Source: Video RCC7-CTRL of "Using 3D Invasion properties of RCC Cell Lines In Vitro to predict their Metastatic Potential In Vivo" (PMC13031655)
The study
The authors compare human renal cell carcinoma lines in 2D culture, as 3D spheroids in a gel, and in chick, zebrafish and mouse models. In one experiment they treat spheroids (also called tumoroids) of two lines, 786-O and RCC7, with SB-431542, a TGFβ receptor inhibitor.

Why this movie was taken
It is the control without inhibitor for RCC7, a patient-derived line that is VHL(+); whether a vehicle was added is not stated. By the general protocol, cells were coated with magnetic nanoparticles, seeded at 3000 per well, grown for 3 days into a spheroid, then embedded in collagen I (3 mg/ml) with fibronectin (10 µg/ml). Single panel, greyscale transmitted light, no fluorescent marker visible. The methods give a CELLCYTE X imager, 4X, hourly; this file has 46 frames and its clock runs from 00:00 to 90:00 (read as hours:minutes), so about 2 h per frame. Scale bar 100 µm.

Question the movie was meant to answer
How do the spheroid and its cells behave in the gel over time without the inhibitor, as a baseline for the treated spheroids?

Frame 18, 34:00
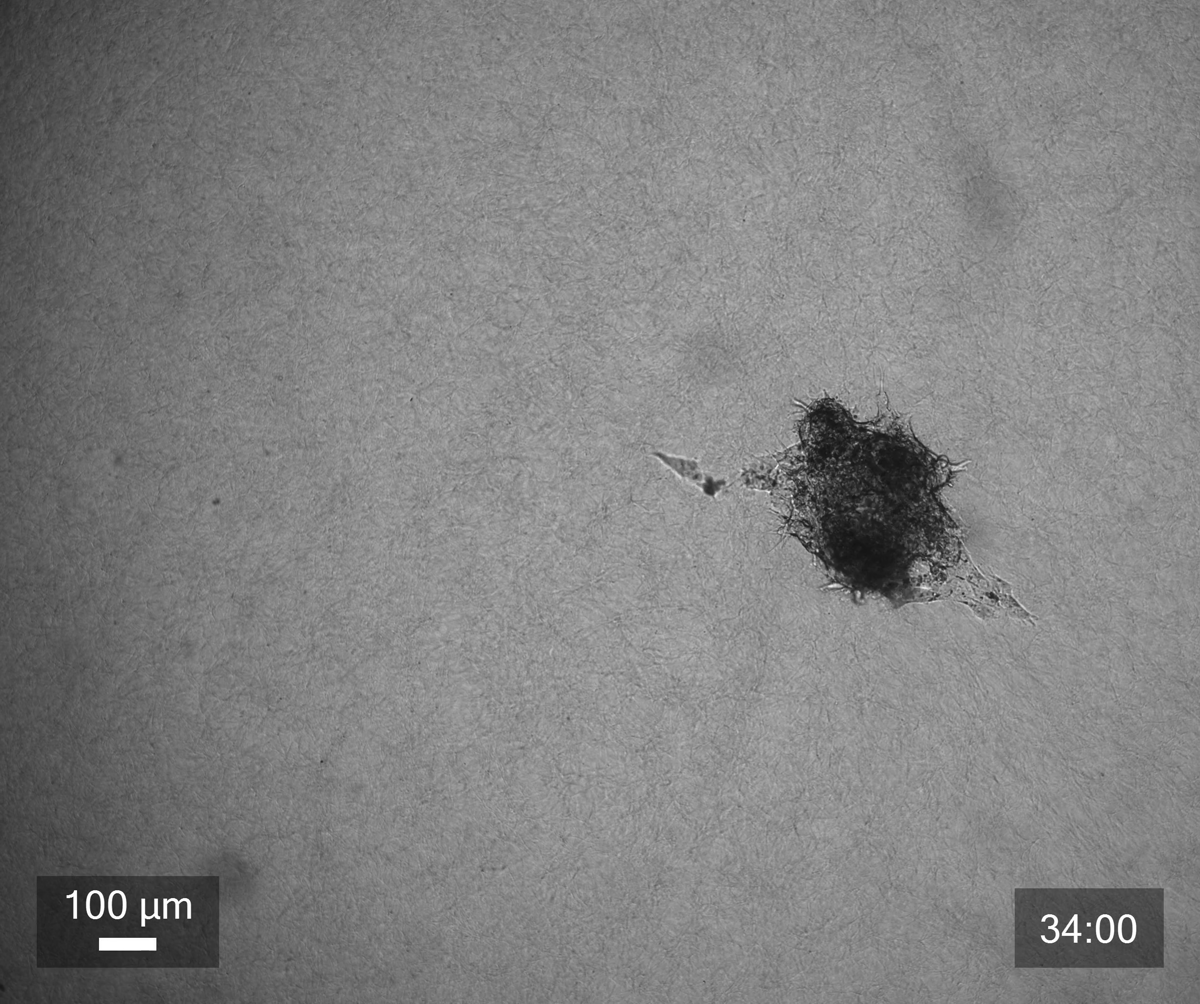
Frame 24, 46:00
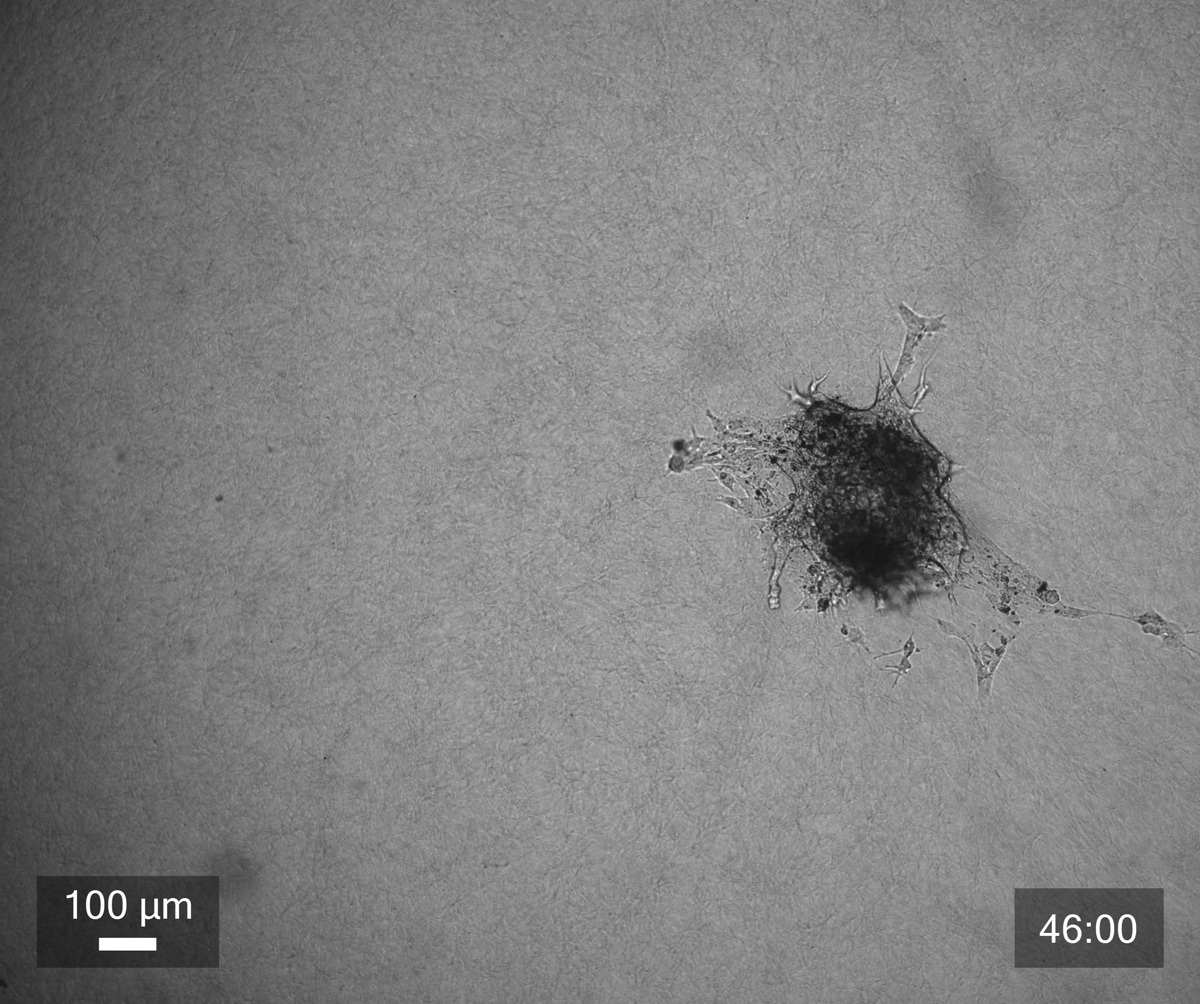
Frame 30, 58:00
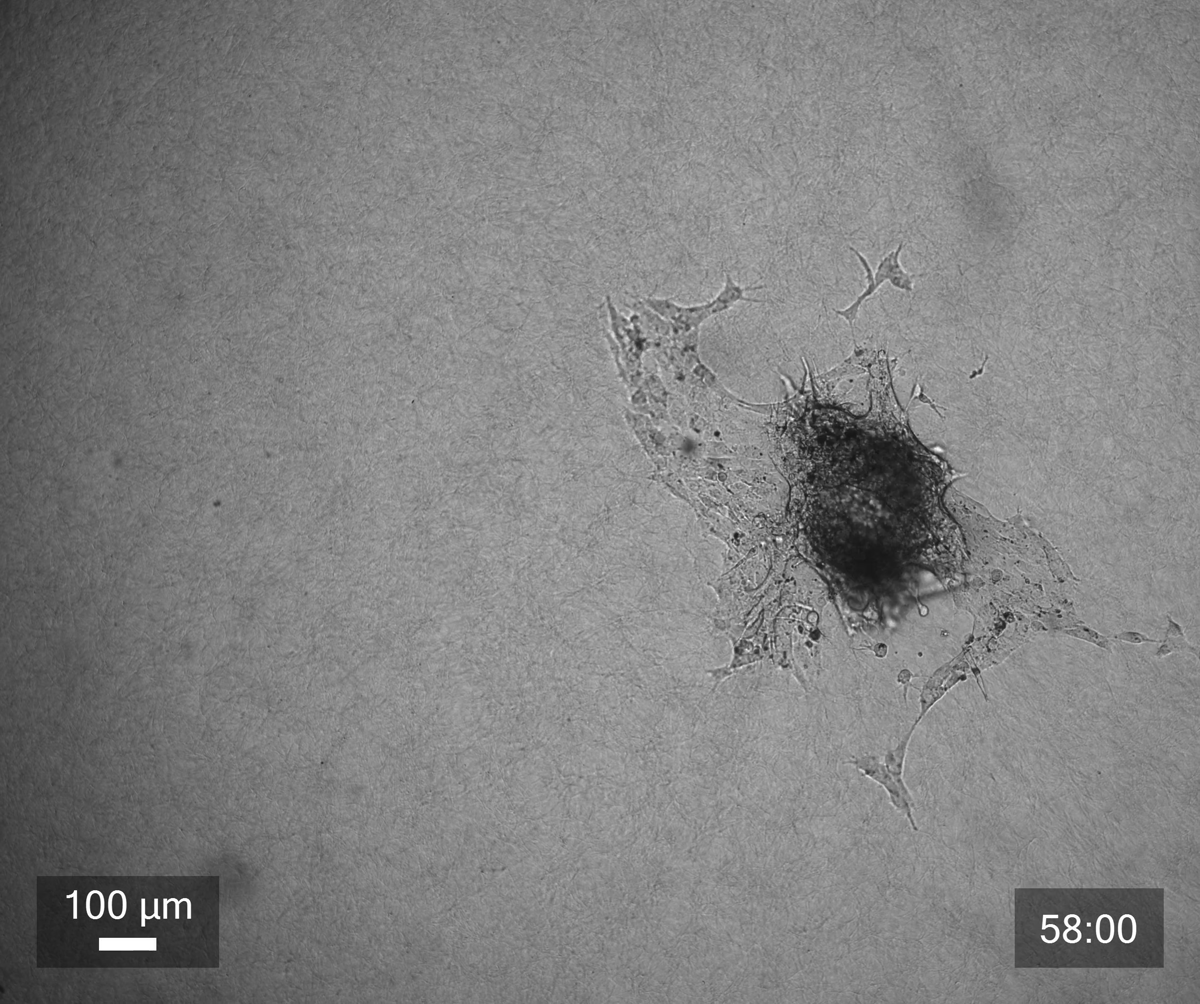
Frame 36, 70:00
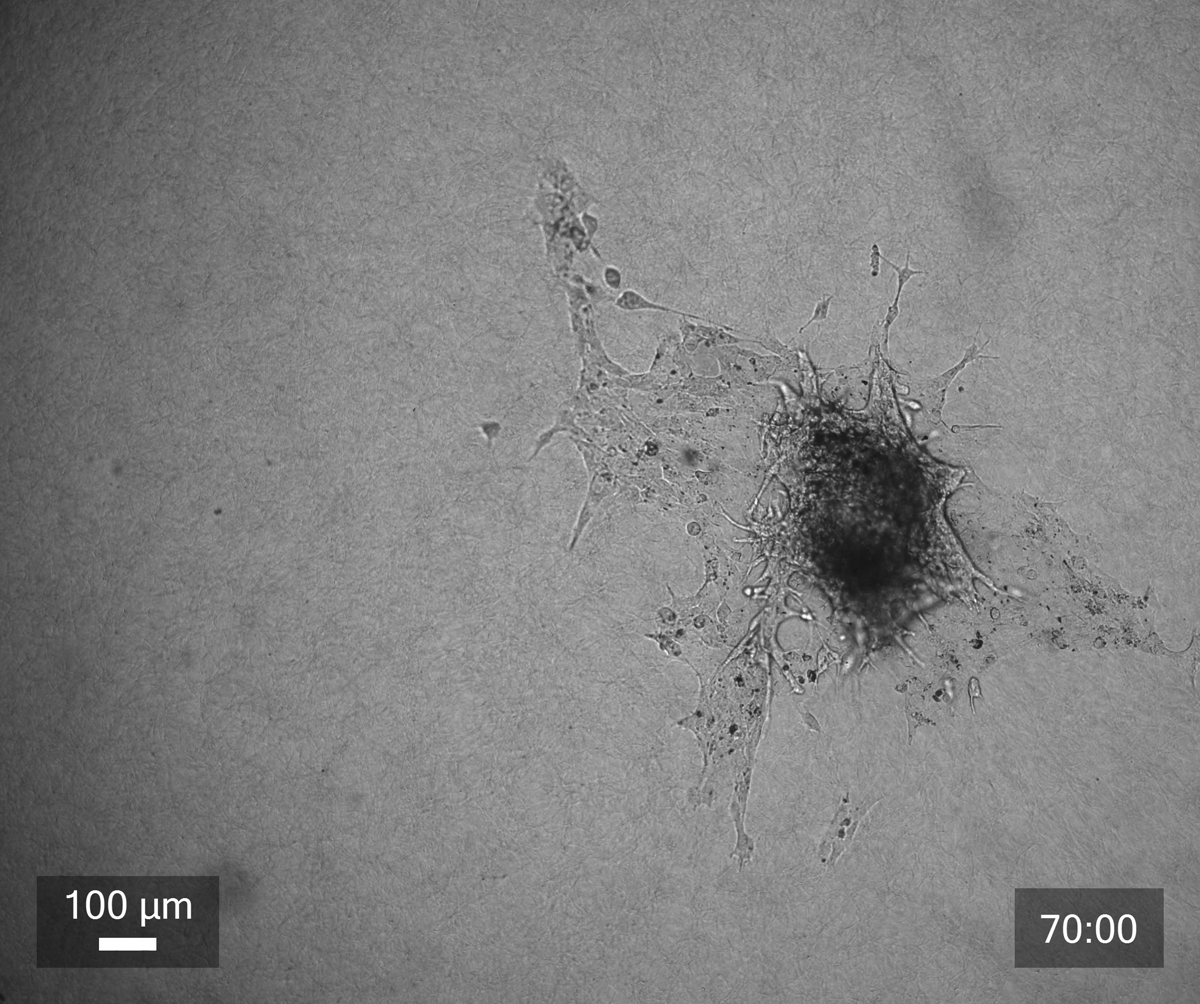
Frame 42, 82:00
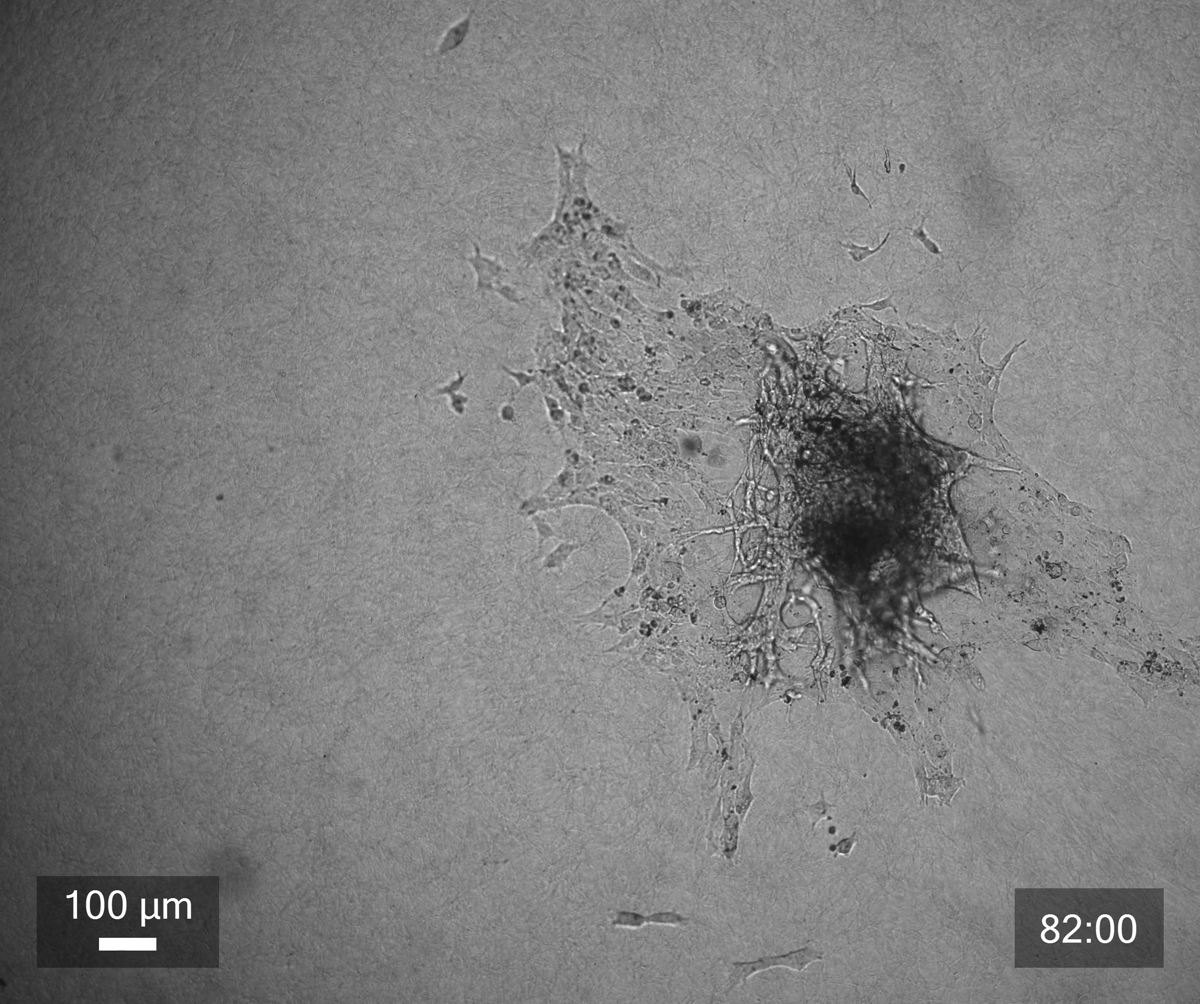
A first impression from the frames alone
Separation of a leader is followed by regression of the group behind it. Seen: the forked leader below the base detaches by 60:00 and its follower strand breaks into scattered granular cells by about 68:00. The leader of the foremost strand parts around 78:00, the tip behind recoils by 80:00, and by 90:00 the sheet has lost its prongs and carries round cells. In contrast, the group that broke away at about 32:00 pulled back and was rejoined, and its front then advanced. Inference: advance may need an attached leader that supplies tension or a path, so breakage may limit collective invasion as well as seed single cells.

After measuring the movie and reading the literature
Leader loss is not reliably followed by retreat
Leading cells do break away from kidney-cancer strands, and one strand tip recoils, but in three movies the remaining front retreated after 33 of 121 detected breaks, close to the 110 of 472 in neighbouring places without a break.

The reader proposed that when a leader cell separates from an invading strand, the group behind regresses, so that advance needs an attached leader. The cause cannot be tested here: no leader was cut and no force or adhesion was imaged. Only the sequence of events can be checked.

The separations are real. After registration, the forked leader below the base is attached at 58 h and free at 60 h; the leader of the foremost strand is attached at 76 h and free at 78 h. The narrow tip behind the second moves back about 95 µm by 80 h. The 32 h group parts and rejoins by 36-38 h.

Regression of the group is mostly not seen. Below the base the broad front stalls within about 15 µm from 58 to 70 h, and a neck had formed before the break. The foremost broad front falls back about 40 µm, then by 90 h lies about 40 µm beyond its earlier position. Two more breaks, at 50 and 66 h, were healed and followed by advance.

Detachments were then detected automatically in three movies and compared with same-time sectors without a break. The front retreated beyond 10 µm within 6 h after about 33 of 121 events, against 110 of 472 controls. By movie: 13% versus 17% here, 14% versus 16% in 786-O-CTRL, 37% versus 28% in RCC7 Video 2. In 786-O-CTRL a leader left at 28 h and its strand extended from 414 to 746 µm by 52 h. Apparent large gains after events come from lost pieces rejoining; later steps match controls.

Some results favour the reader. In Video 2 a large group parts at about 67 h and the body falls from about 750 to 566 µm by 76 h, before recovering. Events still detached at 4 h retreat in 36% of 69. Of seven breaks inspected by eye, three of three healed ones advanced, but only one of four unhealed ones did so steadily. A temporary local stall after an unhealed break is therefore not excluded, though that subset is biased towards low advance.

My reading (inference, about 65%) is fluctuating invasion by weakly cohesive cells with local recoil of a stretched follower. Events are dependent, segmentation flickers, no significance test was run, and there is one spheroid per movie.

The source paper reports pauses and reversals in these lines and speculates on leader-follower dynamics, without analysing detachments. Rupture of invading strands is already studied. The pattern as stated is not established.

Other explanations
These are not all exclusive.
R1. The leader supplies tension or a path, so an unhealed break makes the group regress: about 15%. For: 95 µm narrow-tip recoil at 78-80 h; Video 2 retreat; 36% retreat in events still detached. Against: 786-O-CTRL strand continues without its leader; overall retreat near control rate; that subset is chosen partly by low advance.
R2. Necking or stalling comes first and the break follows: about 35% as a contributor to particular events. For: neck at 56-58 h before the 60 h break; front drop at 72-74 h before the 78 h break; front thins before the 67 h break in Video 2. Against: fronts at detected events were advancing faster than controls beforehand (main movie median 83 versus 28 µm from 8 to 2 h before).
R3. Only the stretched follower recoils once contact is lost: about 60% for the single 78-80 h recoil. For: the narrow tip moves 95 µm, the broad front about 40 µm. Against: 2 h sampling cannot separate recoil from active retraction.
R4. Drift, focus or splice artefact: below 3% for the separations and recoil; moves exceed residual jitter. Focus may add to the 'granular' look.
R5. Round granular cells mean regression or death: cannot tell; no live/dead marker in this movie, and similar cells occur on advancing fronts.

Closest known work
PMC12410839 (opened, keyword passages), the nearest: cancer cells dissociating from a collectively invading strand in microchannels; 'ruptures', mostly of single cells, modelled with leader cells. Same: leaders rupture from a strand. Differs: the passages read treat rupture probability and size, not whether the remaining front retreats. What is left as new here is only a before/after front comparison in renal cancer spheroids, with no clear effect.
PMC13568528 (opened, keyword passages): Potts model in which strands, solitary cells and detached clusters coexist. Differs: simulation, no after-break front test in the passages read.
PMC6176993 (opened, keyword passages): 4T1 and MMT tumours in vivo; single cells detach mainly from collective strands. Differs: fate of the strand behind not given in the passages read.
PMC4893160 (abstract opening only): laser ablation shows leaders direct trunk but not cranial neural crest migration; the causal test the reader proposed, in embryos.
PMC8616115 (abstract opening only): TGF-β1/vimentin and detachment of leading cells. PMC5437311 (abstract opening only): purified leader and follower lines; followers invade little alone.

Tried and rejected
A first threshold segmentation was noisy; a noise-scaled one replaced it, checked by overlay in three movies. First segmentation and event scripts ran out of time. Front widths of 25-40 px alone react to side prongs, so broader widths were added; both are reported. The right strand was not followed after 58 h because it nears the image edge. Drift and repeated frames checked. Not done: significance test, hand check of each automatic event, event test in RCC7-SB431542, laser severing, adhesion or force imaging. Automatic events include segmentation flicker.

